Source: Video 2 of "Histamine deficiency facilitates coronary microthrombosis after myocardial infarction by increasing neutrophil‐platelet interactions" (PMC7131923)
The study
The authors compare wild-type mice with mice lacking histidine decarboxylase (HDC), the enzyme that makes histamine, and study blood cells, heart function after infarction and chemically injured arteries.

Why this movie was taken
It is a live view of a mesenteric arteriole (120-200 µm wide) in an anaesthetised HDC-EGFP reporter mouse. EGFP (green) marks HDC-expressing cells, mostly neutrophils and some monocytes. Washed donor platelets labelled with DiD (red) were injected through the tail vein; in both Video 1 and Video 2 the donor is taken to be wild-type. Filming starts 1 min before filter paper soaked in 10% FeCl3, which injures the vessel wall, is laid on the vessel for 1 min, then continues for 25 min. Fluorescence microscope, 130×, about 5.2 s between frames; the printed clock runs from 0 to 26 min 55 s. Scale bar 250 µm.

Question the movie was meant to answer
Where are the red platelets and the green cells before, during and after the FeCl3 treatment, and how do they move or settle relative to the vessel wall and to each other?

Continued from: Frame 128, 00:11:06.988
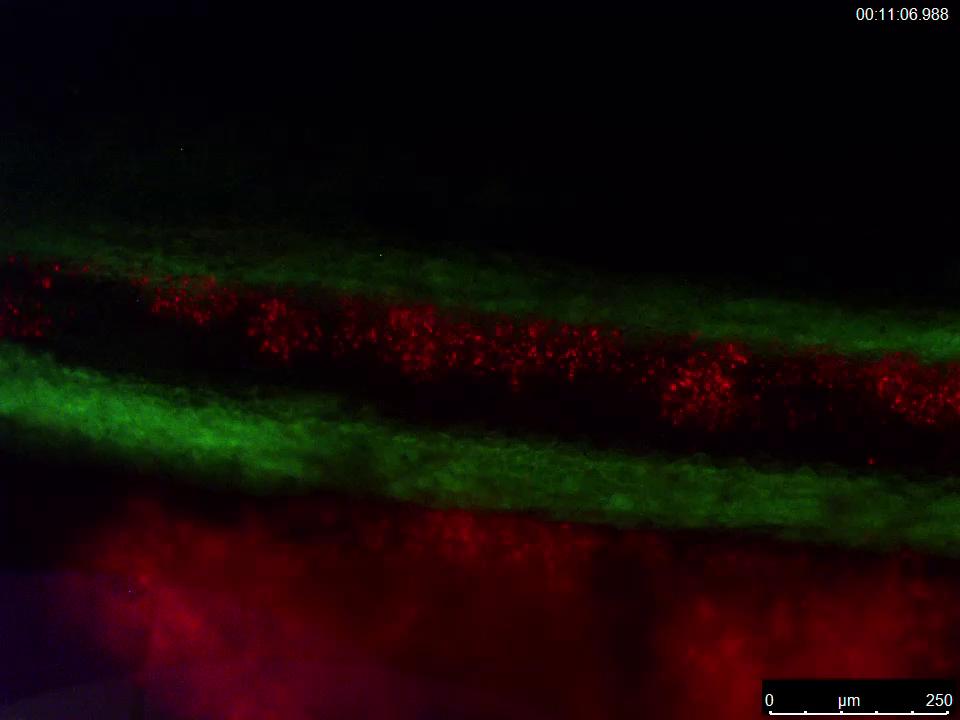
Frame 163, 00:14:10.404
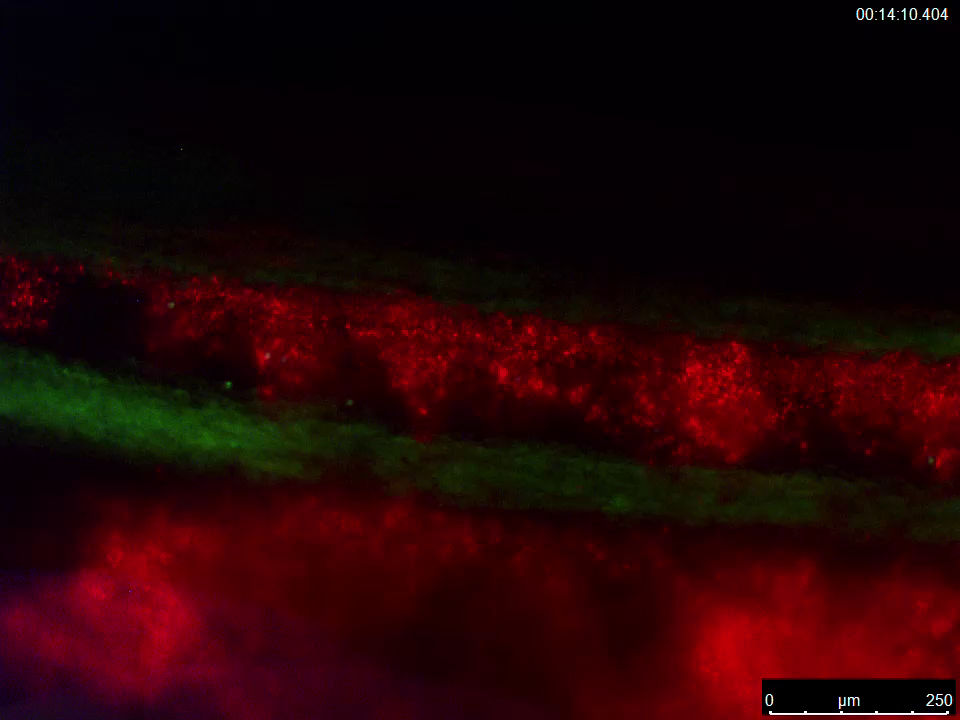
The thrombus passes from a wall-lined band to a mass that nearly bridges the projected lumen, and leukocytes begin to be captured while it is still growing. DiD-platelet clusters widen and fuse fastest in the first minute and a half. The densest reaches the opposite wall by about 13:07, after which its outline changes little. A blurred glow gathers around its specks, probably from platelets stacked above and below focus. Dark pockets remain, so full occlusion is not shown; they may be open lumen or hold unlabelled host platelets, red cells or fibrin.

Small HDC-EGFP cells, about 10 µm across and so neutrophil-sized, appear from 11:44. The first comes into view on the DiD-positive clusters, creeps about 27 µm along the vessel in 16 s and then stops for the rest of the interval, which looks like slow rolling or crawling that ends in arrest. A second moves about 15 µm beside the opposite wall and stops there by 11:59. Several more lodge along that wall and among the clusters, while a bright one first seen at 12:31 is gone by 12:51. Platelet P-selectin could be capturing them, but slowed flow or trapping would also do so. One at the far opposite wall dims steadily in place, perhaps by bleaching or quenching.

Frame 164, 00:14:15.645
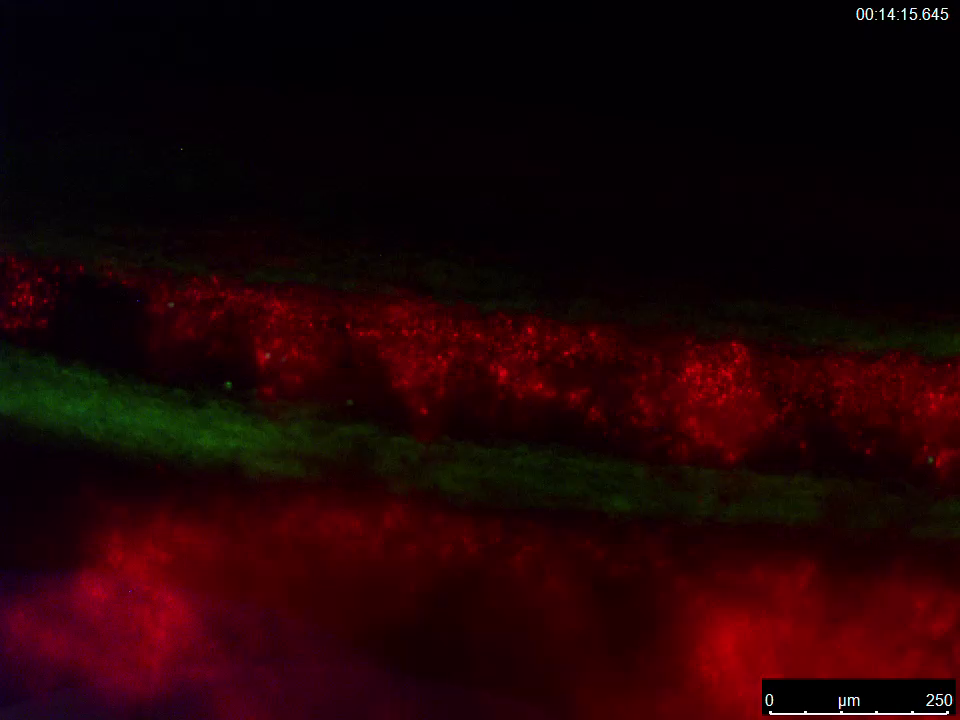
The thrombus and its leukocytes are essentially static over these five seconds. The DiD-platelet clusters, including the one that nearly bridges the projected lumen, keep their outlines and even their individual bright specks, as expected of platelets locked into a cohesive aggregate, probably by fibrinogen bridges and fibrin. The dark pockets between clusters neither fill nor open, so residual flow still cannot be judged.

The small HDC-EGFP cells among the clusters and beside the opposite wall also stay within a few micrometres of where they were. Rolling leukocytes typically cover tens of micrometres or more in this time, so these cells are arrested, by firm adhesion or by trapping in stagnant blood.

Wall fluorescence and DiD signal both dim slightly across the vessel, which suggests a change in light or focus rather than platelet loss. Outside the vessel, the broad DiD-channel patches persist with only subtle changes in texture, too small to show movement.

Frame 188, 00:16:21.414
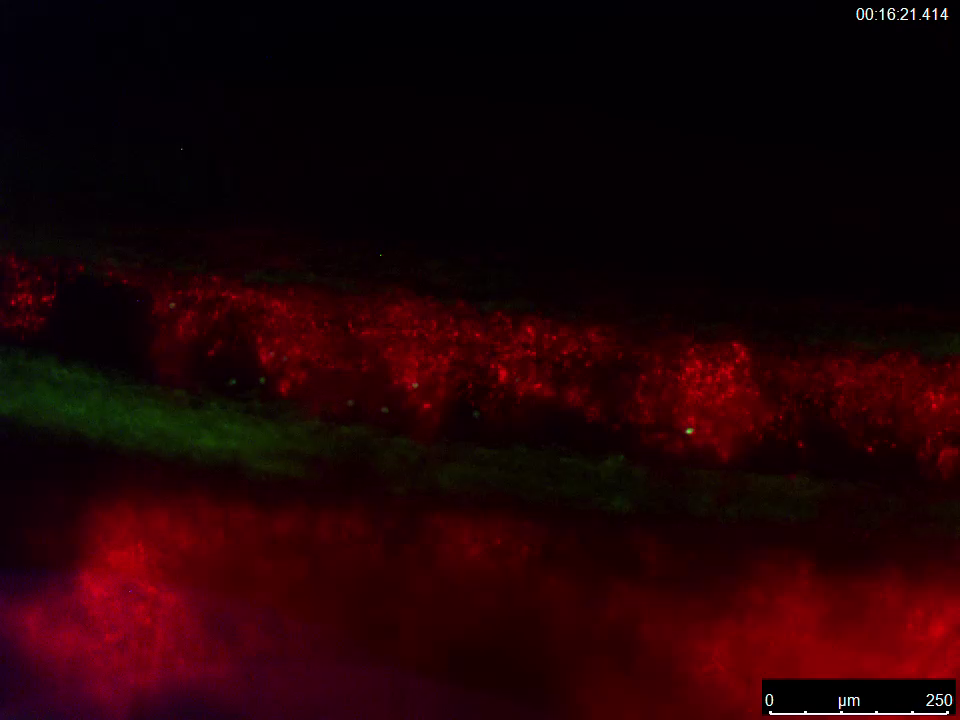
With the thrombus frame largely in place, the main activity is now slow leukocyte capture. Several neutrophil-sized HDC-EGFP cells join, either on DiD-platelet clusters or in the pockets beside them. The brightest appears by 14:36 at the inner edge of the densest cluster and is still there at 16:21. Others settle by about 14:58 and another by 16:00. At 14:31 a row of four equally faint HDC-EGFP spots about 75 µm long runs from a cluster toward the opposite wall, and it is gone 5 s later. It may be one passing cell caught at successive positions, or a short file of cells. Together with the staggered arrivals, it suggests that blood still reaches the vessel, so complete occlusion is unlikely. P-selectin capture remains likely on clusters; cells in DiD-poor pockets may instead adhere to fibrin, host platelets or endothelium.

Most stay put, but one near the opposite wall creeps roughly 8 µm in two minutes and dims, perhaps by crawling or by clot tension. One cell near a distal cluster fades steadily until it is lost by about 15:07; because it never leaves its place, loss of EGFP signal explains this better than detachment.

DiD-platelet growth is modest: glow fills some gaps, while the large dark pockets persist. In the neighbouring tissue or companion vessel, DiD patches slowly rearrange.

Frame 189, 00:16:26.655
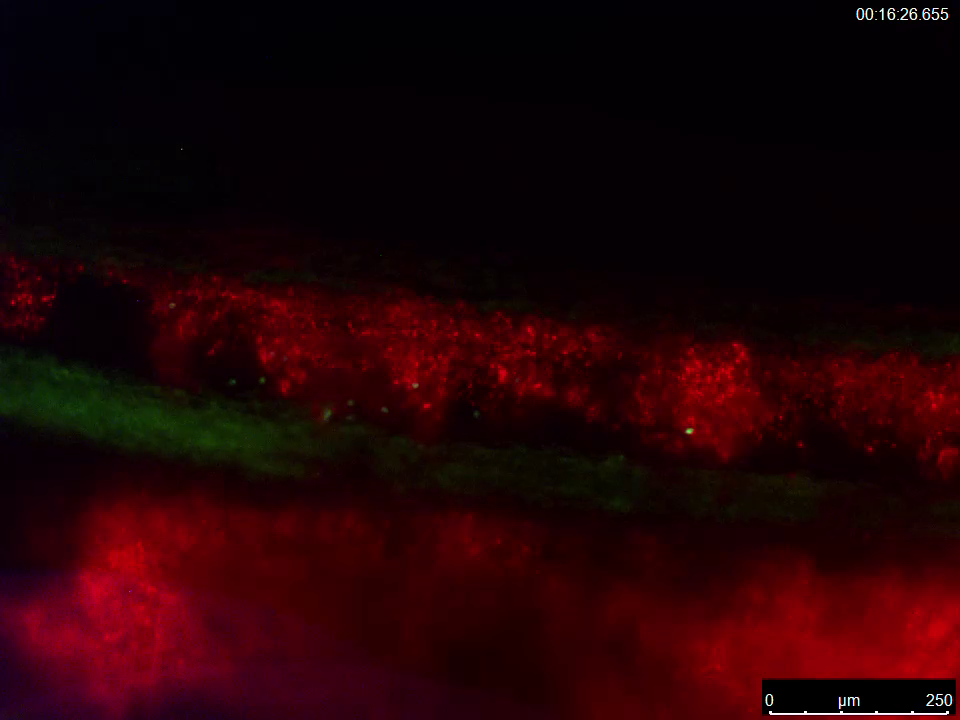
A further HDC-EGFP signal arrives beside the opposite wall within these five seconds, while the thrombus itself holds still. It appears about 30 µm from leukocytes already lodged there, in a pocket that had little DiD signal. It is roughly 20 µm long and somewhat double, so it may be two neutrophil-sized cells, or one cell smeared by movement during exposure. A faint DiD haze appears around it at the same moment, as if a leukocyte had arrived with a few platelets attached; spill-over from EGFP could add to this. The neighbouring cells keep their places and brightness, so a focus change is unlikely to have revealed it. A cell probably came in with blood still moving along this side of the clot, which supports my earlier view that the vessel is not fully blocked, though crawling in from another depth is possible. One frame cannot show whether it is arrested, rolling or passing. Capture by endothelium, fibrin or unlabelled host platelets is as plausible as binding through the labelled ones.

The brightest HDC-EGFP cell stays fixed on the densest cluster, and the DiD-platelet outlines and dark pockets do not visibly change.

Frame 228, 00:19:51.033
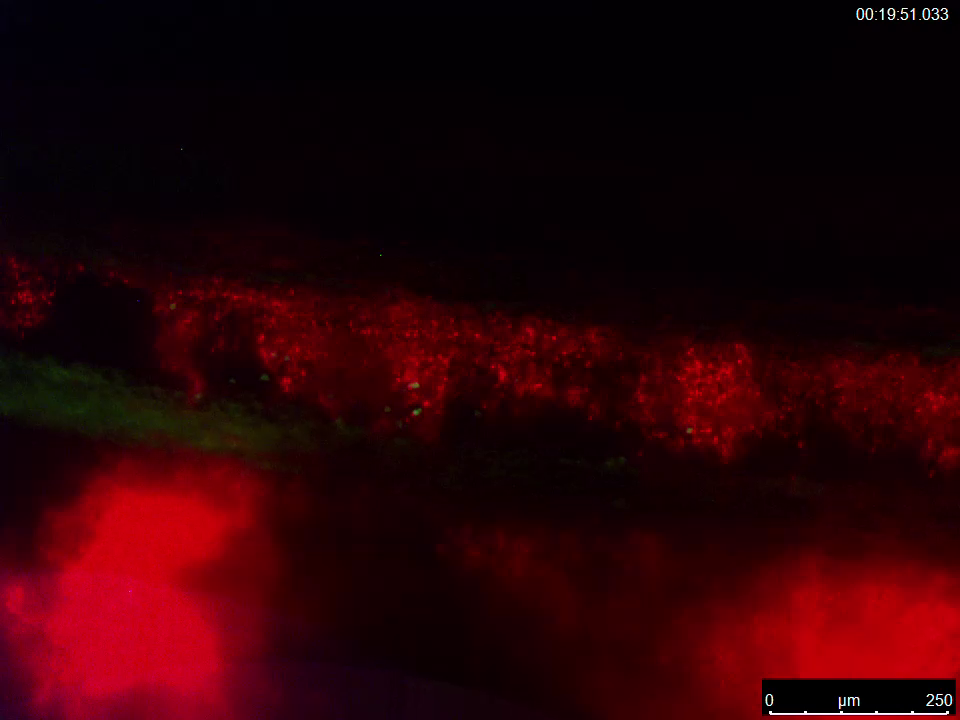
The clot keeps collecting leukocytes and changes mostly at its edges, while platelet-rich blood next to the vessel undergoes a larger rearrangement. A curved DiD-platelet strand extends about 40 µm from an existing cluster between two dark pockets from about 17:07 and reaches near the opposite wall by about 18:40. Platelets may be adding along a slow remaining flow path. The main cluster outlines and large pockets persist.

The HDC-EGFP signal seen at 16:26 stays within about 10 µm of its place and fades over the next half minute or so. A bright cell appears about 120 µm farther along, beside a DiD cluster, at 16:32 while the first is still there; it is probably a different cell, and it stays to 19:51. Another lodges nearby by 16:58, one is bright beside the opposite wall by about 18:27, and one appears at the strand's tip near 19:19. These arrivals suggest that some blood still moves along this margin, though crawling could contribute. The brightest cell dims in place, as the wall does, favouring bleaching or quenching over detachment.

Outside the vessel, diffuse DiD signal withdraws roughly 200 µm, fastest from 18:11 to 19:14, as a dense mass brightens. This fits platelets shifting or packing in a companion vessel, perhaps as flow stalls or reverses, rather than static autofluorescence.

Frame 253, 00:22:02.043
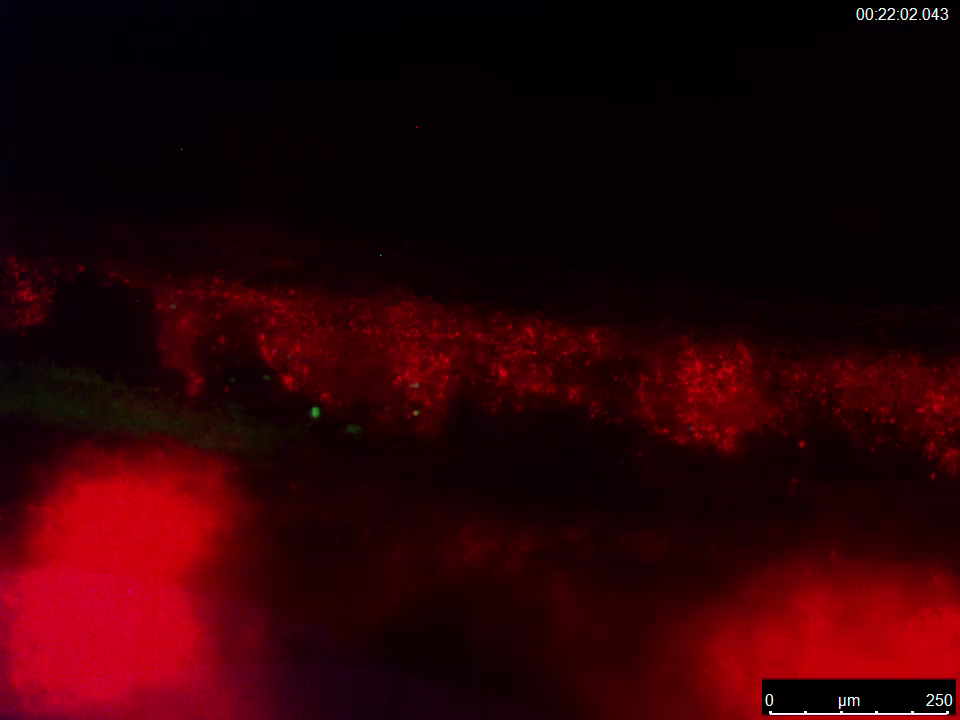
The clot holds its shape while leukocytes still reach its margin. An HDC-EGFP cell appears beside the opposite wall at 21:31 and is in the same place at 22:02. A brighter one appears about 60 µm from it at 21:52, within one 5 s interval, and has not moved by 22:02. The older cells and wall are dimming, so a gain in light cannot explain these arrivals. They support blood still moving along this DiD-poor side, though crawling from another depth is possible. Both cells have probably arrested, perhaps on endothelium, fibrin or unlabelled host platelets.

The formerly brightest leukocyte stays put but keeps fading, while a smaller one near it is lost, by detachment or loss of signal. DiD-platelet clusters, the curved strand and the dark pockets persist, with no clear growth or break-up.

Outside the vessel, the dense DiD mass shifts roughly 25–30 µm and rounds up over two minutes. Because the clot does not move with it, this looks like slow packing or displacement of near-stagnant platelets, not tissue drift.

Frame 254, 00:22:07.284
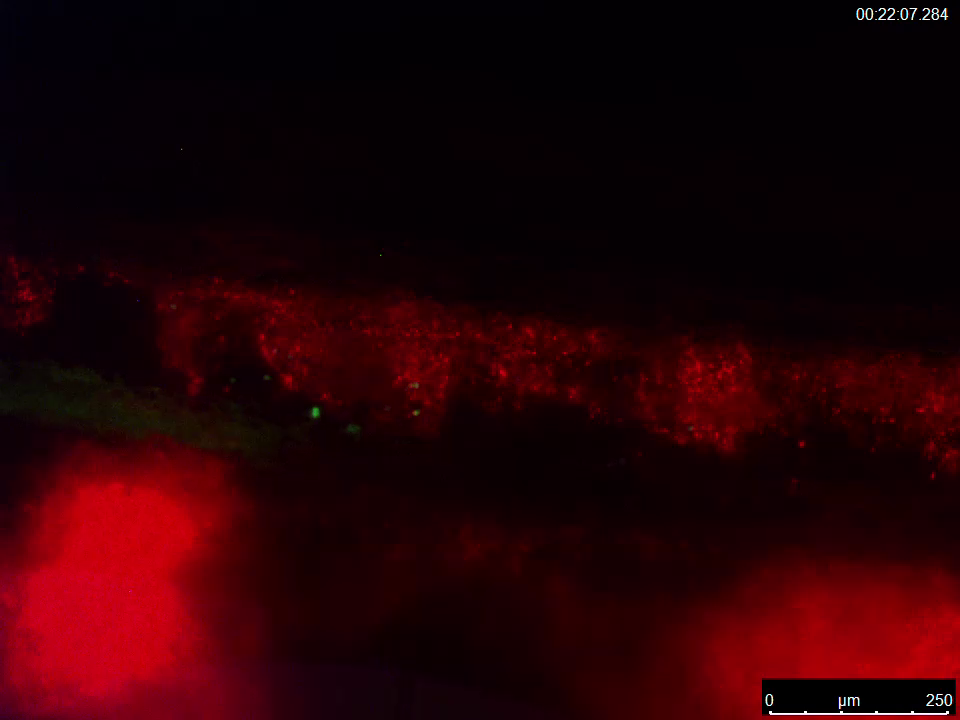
The leukocyte that reached the opposite wall at 21:52 is still held there, so it has probably been captured rather than just passing. It has stayed within about a micrometre of its place and keeps its brightness. Rolling or free flow would normally carry it farther even in five seconds, although a stalled blood column could also hold it. Its dimmer HDC-EGFP neighbour, about 60 µm away, stays too. Neither has much DiD signal beside it, so endothelium, fibrin or unlabelled host platelets remain plausible anchors.

The thrombus does not visibly change: DiD-platelet clusters, the two isolated deposits beyond the clot's inner margin and the dark pockets keep their places. DiD signal dims together in the clot and in both platelet-rich masses outside the vessel, which fits a change in excitation or exposure better than platelet loss. The apparent shrinkage of the dense mass's glow is therefore not evidence of further packing.

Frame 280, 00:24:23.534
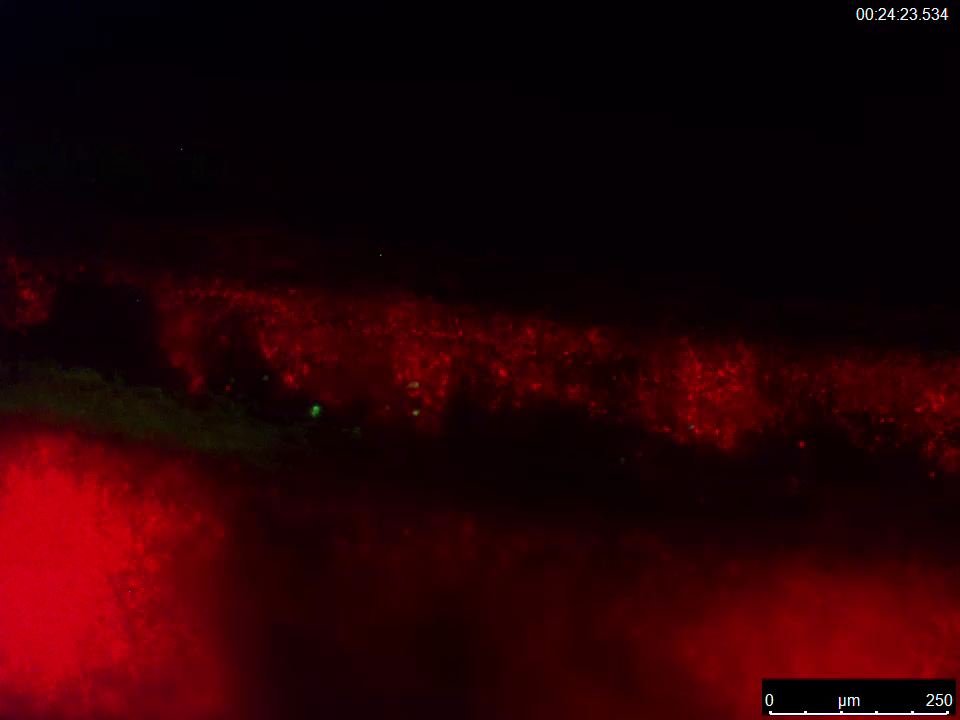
The arteriole's clot stays in place while platelet-rich material beside the vessel creeps away, leaving some platelets behind. The saturated edge of the dense DiD mass retreats roughly 75–115 µm, mostly after 22:54, from the side facing the second diffuse mass. A speckled fringe emerges there by 23:36 and persists, as if a loose, near-stagnant platelet column were drifting through a companion vessel past attached aggregates. The retreating glare may simply have hidden those aggregates earlier. Because the mass also loses its rounded outline, slow displacement now explains it better than the packing I suggested.

The HDC-EGFP cell that arrived at 21:52 stays within a few micrometres of its place for two and a half minutes, which makes durable arrest or trapping much more likely. Its neighbour fades almost completely in place, probably by bleaching or loss of EGFP rather than detachment.

A DiD speck appears and persists about 10 µm from another dim leukocyte in a dark pocket; contact between them is unproven. The main clusters neither grow nor break up visibly.

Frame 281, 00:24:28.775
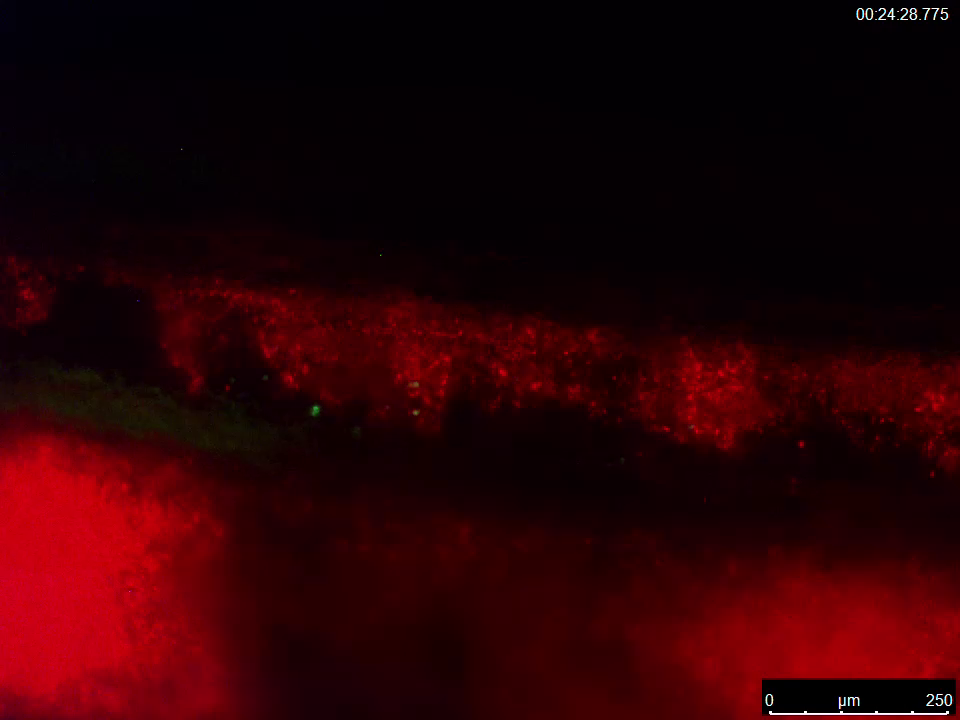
The clot and its captured leukocytes hold still over these five seconds, as expected of a cohesive platelet aggregate with arrested or trapped cells. The DiD-platelet clusters, the dark pockets and the isolated deposits beyond the clot's inner margin keep their places. The HDC-EGFP cell that arrived at 21:52 also stays put, as do the two leukocytes on a neighbouring cluster and the dim ones farther along, and no new cell arrives.

DiD signal rises slightly in the clot and in both platelet-rich masses outside the vessel, while wall EGFP does not clearly rise. Since platelets in separate places would hardly accumulate in step, a small change in DiD-channel illumination or exposure is more likely than recruitment. The saturated edge of the dense mass spreads a little toward its speckled fringe, but the fringe itself keeps its pattern, so this is probably brighter glare rather than the platelet column moving back.

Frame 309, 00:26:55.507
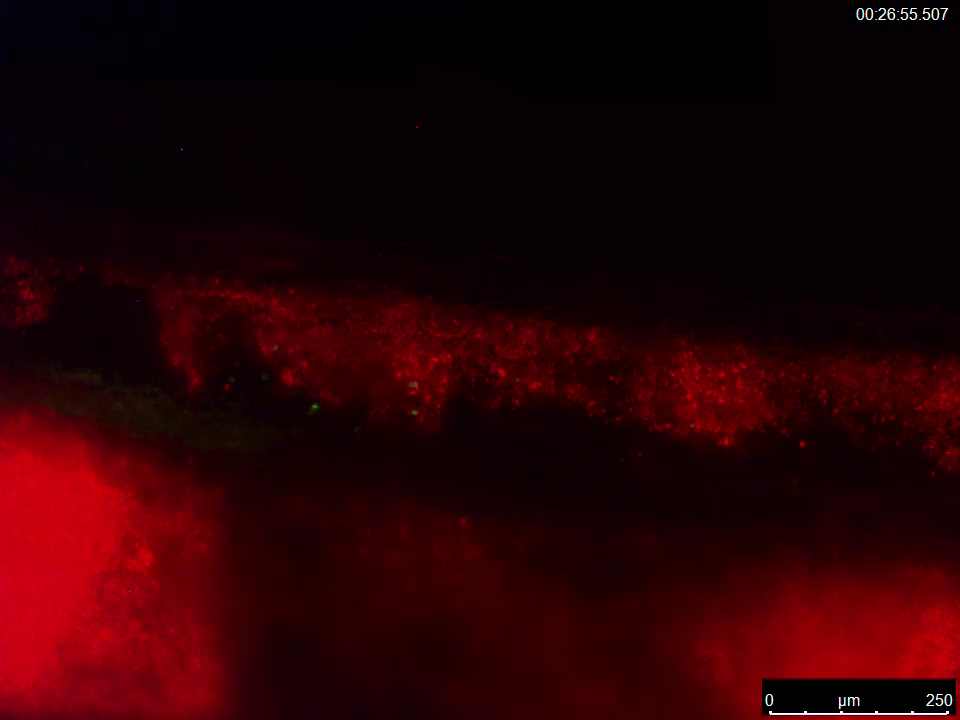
The arteriole ends the recording with a stable thrombus that still holds leukocytes, but shows no resumed growth or large break-up. DiD-platelet clusters and dark pockets keep their layout while their signal dims slightly.

No new HDC-EGFP cell clearly settles. The one that arrived at 21:52 is still held after about five minutes, having crept only about 8 µm toward the clot, which makes firm adhesion or trapping the best explanation; slow crawling or clot tension could account for the small shift. It dims along with the wall, probably by bleaching or continued quenching. The DiD speck beside a dim leukocyte also keeps its spacing, so both are held, though contact remains unproven.

In the probable companion vessel, the dense DiD mass recedes slightly from its speckled fringe, and a compact clump there becomes clearer from about 25:16. Its edge facing the arteriole instead spreads roughly 20 µm toward the wall, so dimming alone cannot explain the change; near-stagnant platelets are probably still shifting around attached aggregates.

